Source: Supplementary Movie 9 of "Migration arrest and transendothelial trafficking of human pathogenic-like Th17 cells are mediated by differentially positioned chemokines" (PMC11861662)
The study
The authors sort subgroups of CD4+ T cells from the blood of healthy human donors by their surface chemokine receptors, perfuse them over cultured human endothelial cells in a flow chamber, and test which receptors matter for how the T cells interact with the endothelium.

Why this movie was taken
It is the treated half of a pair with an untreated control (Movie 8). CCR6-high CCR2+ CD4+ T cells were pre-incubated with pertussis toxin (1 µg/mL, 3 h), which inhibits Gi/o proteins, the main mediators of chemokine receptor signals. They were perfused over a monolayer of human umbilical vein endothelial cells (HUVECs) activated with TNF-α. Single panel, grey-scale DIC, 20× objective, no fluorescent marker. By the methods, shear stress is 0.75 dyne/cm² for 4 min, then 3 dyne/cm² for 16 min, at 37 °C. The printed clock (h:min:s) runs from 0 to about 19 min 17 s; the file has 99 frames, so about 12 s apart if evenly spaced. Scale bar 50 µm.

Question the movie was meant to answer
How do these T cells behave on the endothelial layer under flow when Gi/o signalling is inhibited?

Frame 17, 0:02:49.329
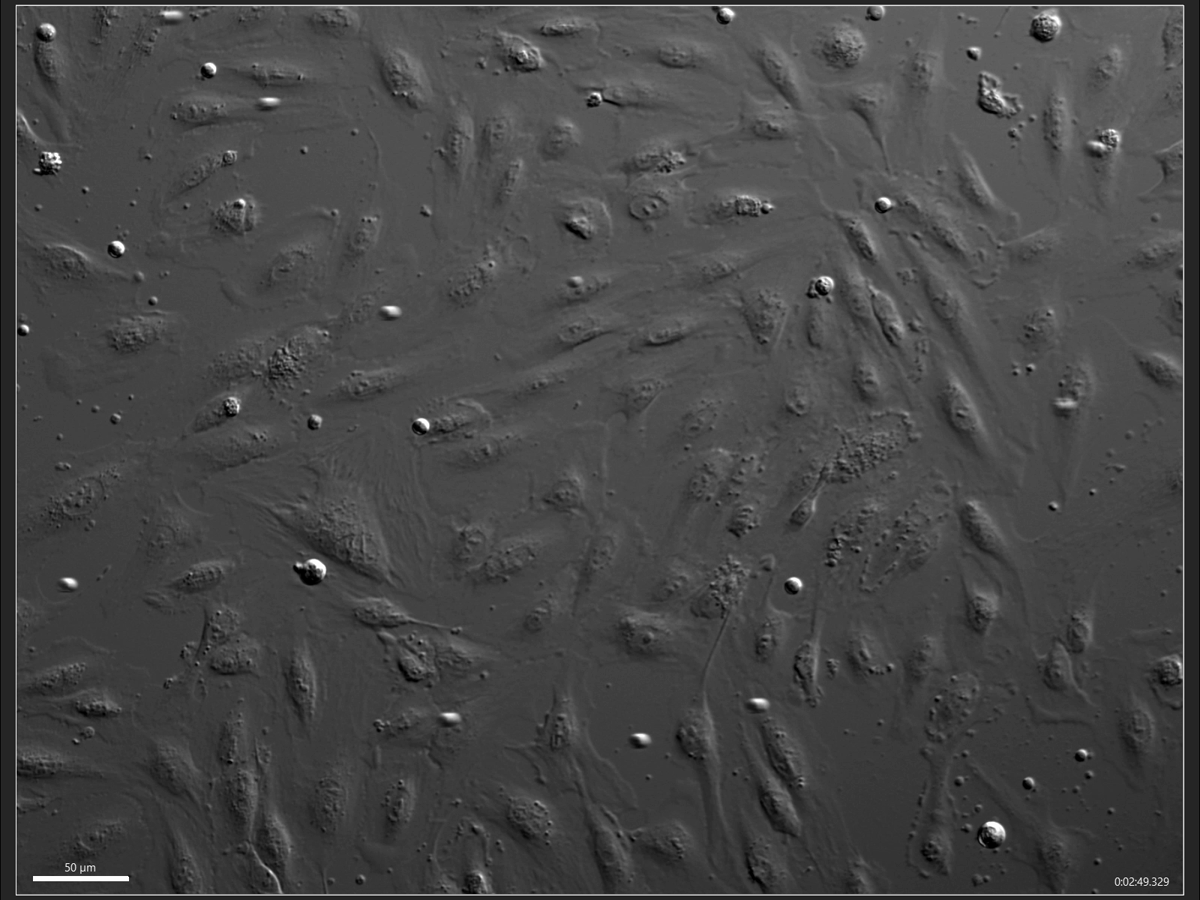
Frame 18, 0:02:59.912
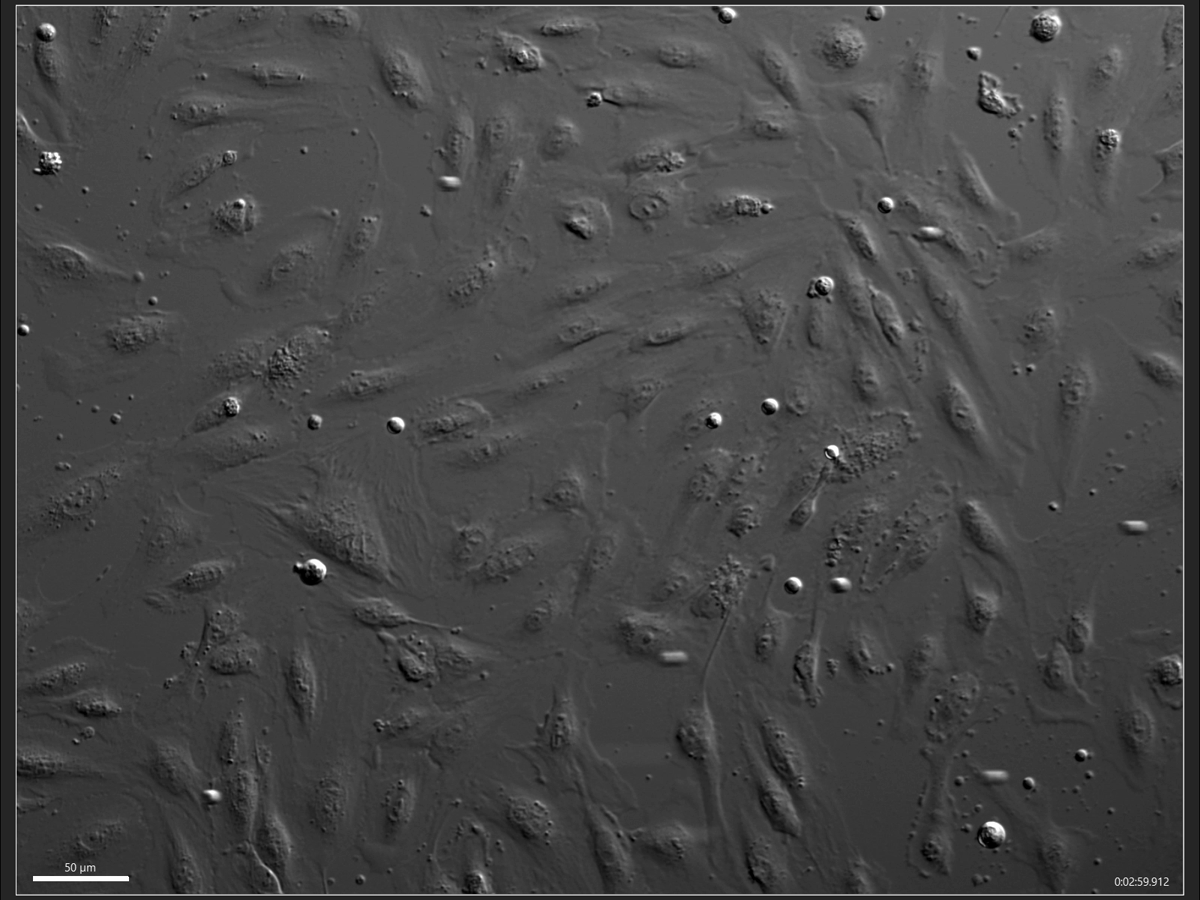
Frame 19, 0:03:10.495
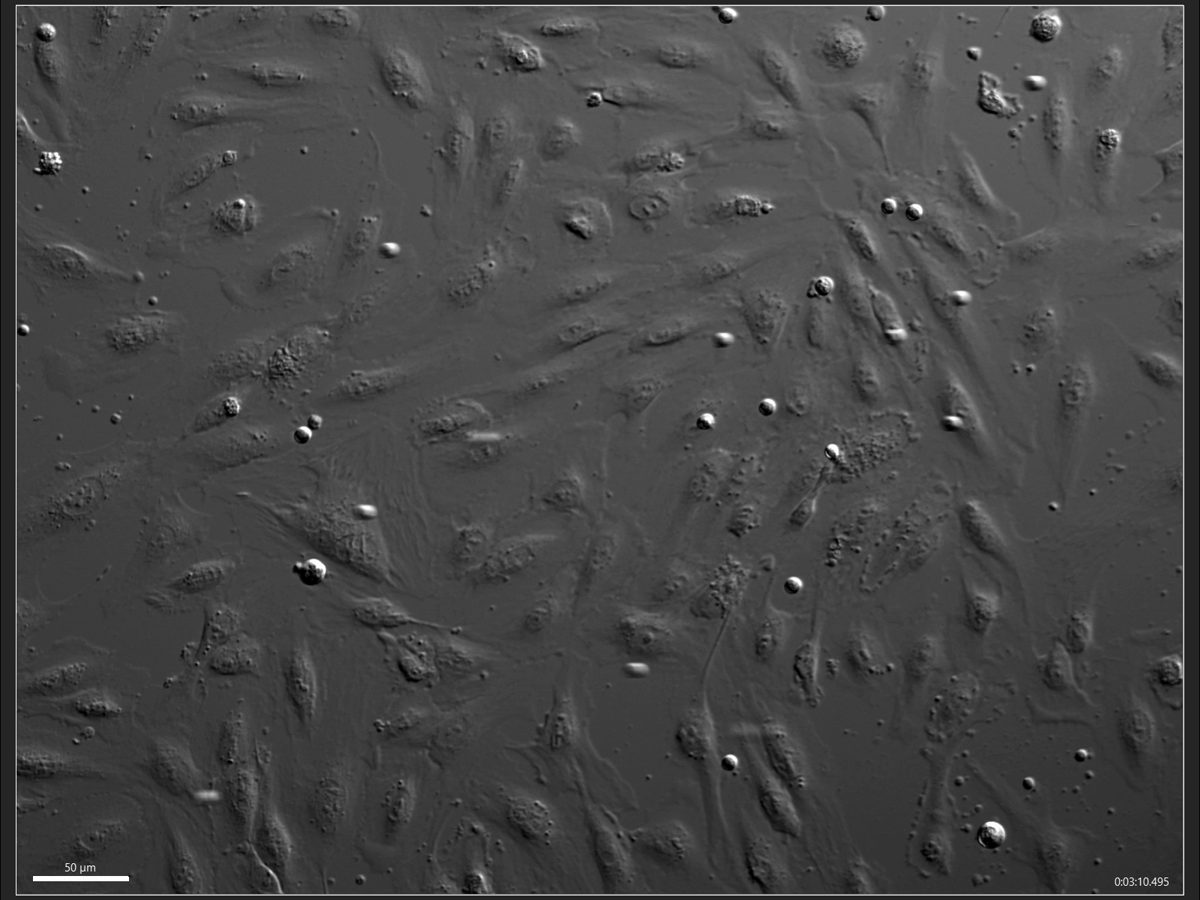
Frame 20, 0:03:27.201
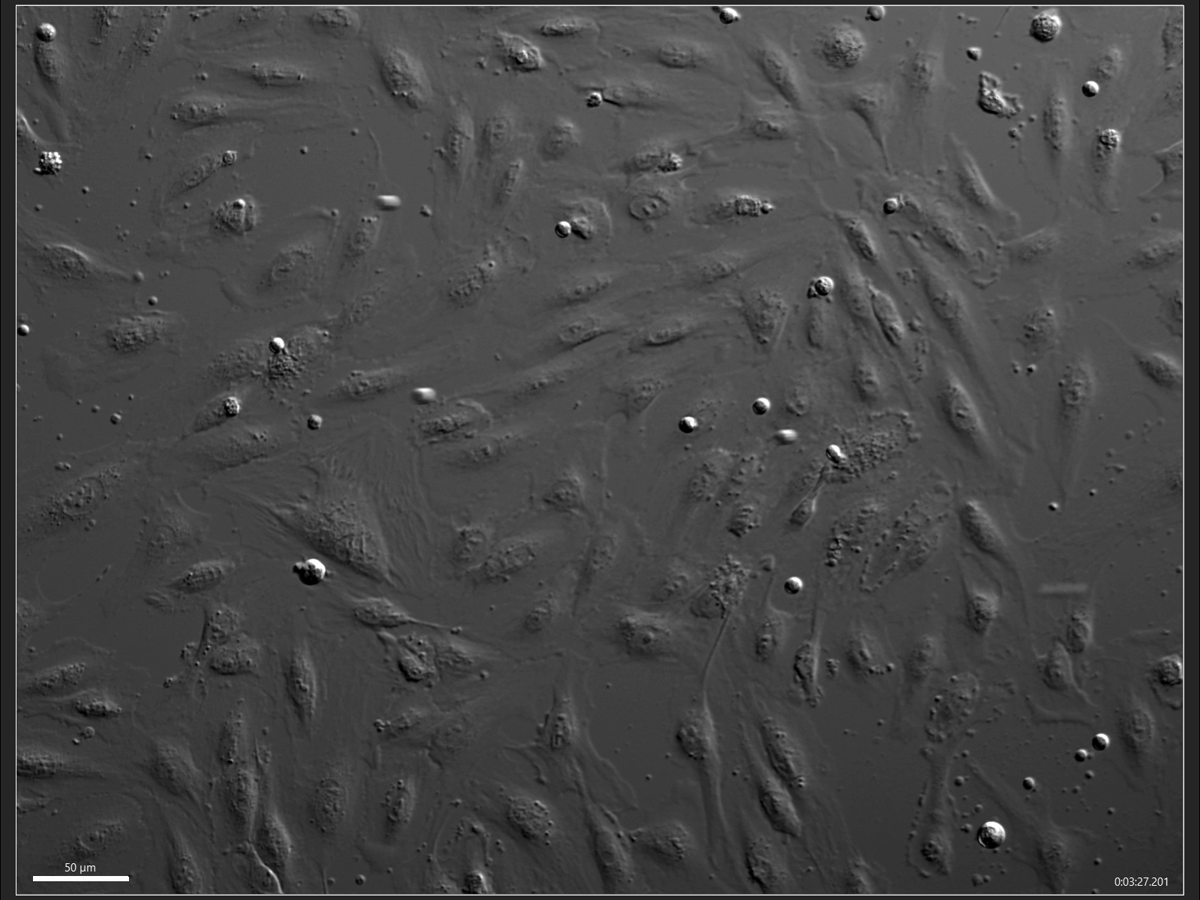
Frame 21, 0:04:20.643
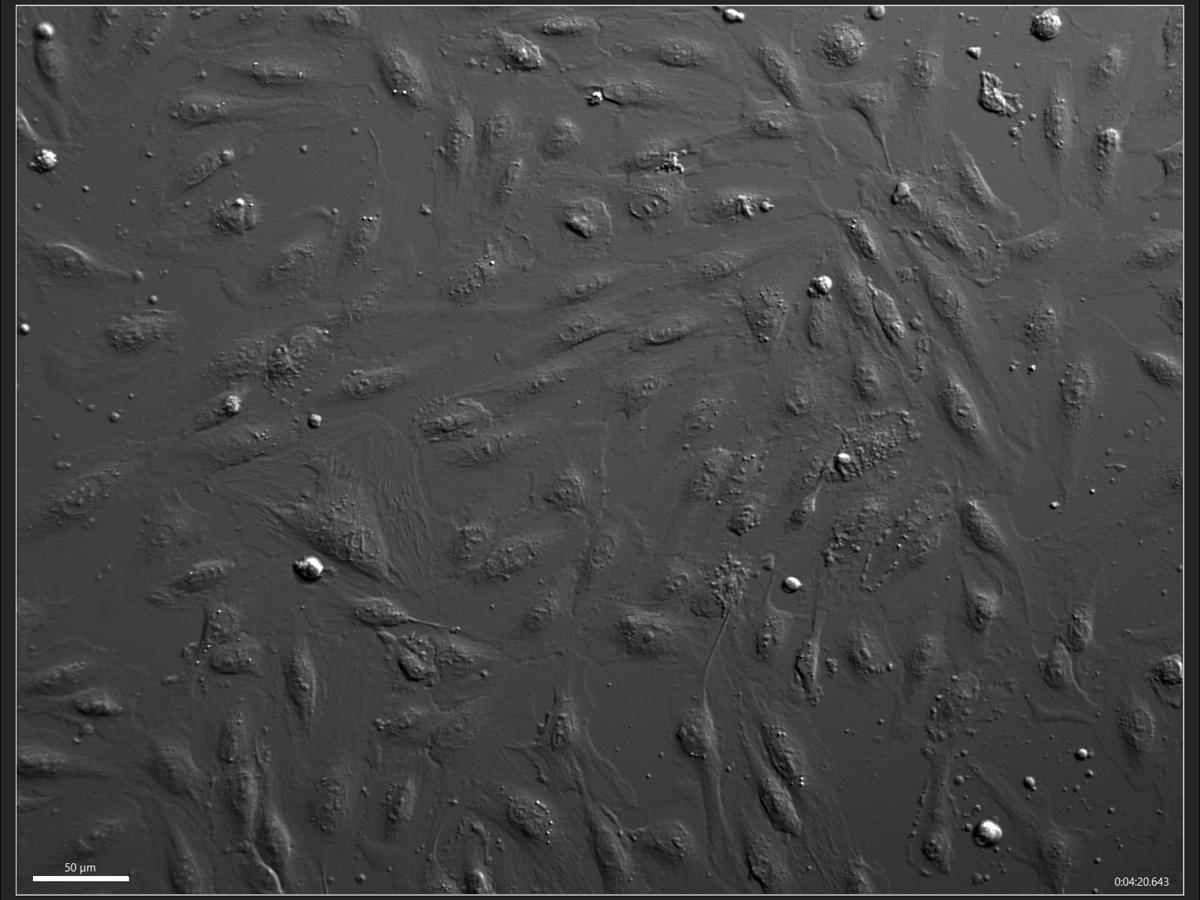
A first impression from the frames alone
One T cell polarises and crawls across and against the flow after pertussis toxin. Seen: the cell stops rolling by about 2:39, points a projection upstream and creeps about 5 µm against the flow before the shear rise. What is probably the same cell then covers nearly 60 µm between 4:20 and 16:25, alternating between stretched and compact with a rear knob. Drag cannot push it along that path. Known: such crawling on HUVECs usually needs LFA-1 on ICAM-1, and chemokine activation of LFA-1 usually goes through Gi. Inference: this cell has residual Gi activity, Gi-independent integrin activation (G12/13, Gq, receptor tyrosine kinase or mechanical outside-in), or was activated by the toxin's B subunit. It could represent a toxin-resistant minority with biology of its own.

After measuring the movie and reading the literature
A few toxin-treated T cells still crawl
After pertussis toxin only three T cells in this field withstand the rise in flow, and all three become active: one crawls about 70 µm across and against the flow, one spreads slowly upstream, and one probably slips beneath the vessel-wall cells.

What is not tested comes first. No read-out shows that Gi is blocked in these cells, no integrin antibody was used, and there is no second toxin movie of this subset. The only other toxin movie I opened speaks against generality: Movie 7, a different subset, keeps one cell in high shear and it hardly moves (about 3 µm), although it changes shape.

The observation itself is real. Pertussis toxin should stop chemokine receptors from switching on the integrins that hold a T cell on endothelium. About 12 new bodies are visible at 3:27; three remain once the shear has risen. Cell A stops at about 2:39, extends a projection upstream and moves about 4.5 µm that way by 3:27. It then goes 28 µm upstream and 65 µm across the flow by 19:42, at about 5 µm/min, stretching and rounding with a rear knob. A static particle moves 0.4 µm, flow is leftward, and frames seen twice because the file rewinds agree within 0.4 µm. Drag cannot make this path. Most upstream gain is early; later the cell follows an endothelial margin, which may steer it. The link across the 53 s gap is likely, not proven.

A is not alone. Cell B puts out an upstream projection after about 6:40 and advances about 14 µm. Cell C polarises and its cap contrast falls from 173 to about 50 and stays low, as in several untreated cells of Movie 8, whereas A and B stay bright at the end. That meets the authors' stepwise darkening, but flattening on top is possible. So 3 of 3 are active, 1 of 3 crawls far, and 1 of 3 probably transmigrates.

The source paper has part of this. Its text says transmigration was completely blocked; Fig. 4b shows a few arrested cells and one donor near 33% transmigrated/arrested. My count would give that point, but the match is inferred. Crawling is not described in the passages read.

The nearest paper, on MAIT cells, reports toxin-resistant arrest of memory CD8+ cells, and upstream crawling of CD4+ cells on HUVEC is established. Untreated cells here crawl comparable distances. Incomplete inhibition in a few cells is the simplest cause, Gi-independent integrin activity a close second; neither was tested. A 'toxin-resistant minority with its own biology' is possible but unsupported. What remains is modest: in one field the survivors are motile, not merely stuck, and 'completely blocked' has an exception.

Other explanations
1. Gi-independent integrin activity, about 35%. For: toxin-resistant arrest in human memory CD8+ cells, and in effector cells ascribed to high integrin and constitutive PLC-gamma1 (PMC5869018 citing Shulman 2011). Against: crawling in only 1 of 3 cells here and 0 of 1 in Movie 7 (another subset).
2. B-oligomer as T-cell stimulus, about 10%. For: Gi-independent and mitogenic effects exist (a check, abstract). Against: all cells got toxin, yet only 3 of about 12 bodies at 3:27 stay, and arrest falls overall in Fig. 4b. Not tested.
3. Untreated or contaminating cell, about 5%. Not testable.
4. Two different cells across the 53 s gap, about 5%. Alters only the pre-shear link; the crawl from 4:20 stands.
5. Drift or drag: excluded as main cause by the static particle and the direction.
6. Contact guidance by a HUVEC margin beside a smooth, possibly bare area: may set late direction; compatible with all of the above.
For C: flattening on top of a granular endothelial cell instead of TEM, about 30%; grey-scale DIC alone cannot exclude it.

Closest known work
NEAREST: PMC5869018 (opened; same flow assay with MAIT cells): toxin halves arrest of human memory CD8+ subsets, eliminates TEM, and the authors discuss toxin-resistant arrest, citing Shulman 2011 for effector cells. Differs: CD8+ cells; passages read do not describe crawling after toxin. LEFT AS NEW: only that 1 resistant CCR6-high CCR2+ CD4+ cell crawls for 16 min (3 of 3 active) in one field. 
PMC11861662 (source, opened): residual arrest and one TEM plotted, no crawling. PMC6527389 (opened): human CD4+ T cells crawl upstream on TNF-activated HUVEC via LFA-1; no toxin in passages read. PMC3202852 (opened): Gi-independent B-oligomer effects. PMC4038594 (abstract only): toxin raises intravascular crawling of leukocytes in mice by an indirect route. PMC3760862 (abstract only): B-pentamer induces TCR signalling.

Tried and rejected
Even 12 s timing: rejected, the file rewinds. A as a lone exception: rejected, 3 cells stay and all are active. First tracker lost B, and A before 3:27; replaced by a local window and bright centroid. The local tracker wandered 6 µm on textured debris, so A's numbers come from background subtraction, and B's 14 µm was checked by eye. The linker in a check also follows endothelial features and breaks tracks, so only fragments of at least 15 µm (20 in Movie 8, median net 41 µm) serve as a rough control. Upstream bias in Movie 8: not claimed, flow sign there was unresolved (5 left, 6 right). Crawling as a general property of toxin-resistant cells: not supported, Movie 7 is 0 of 1. Cap loss alone as proof of TEM: rejected, A itself dips to 79 at 5:14 and recovers; C stays low.

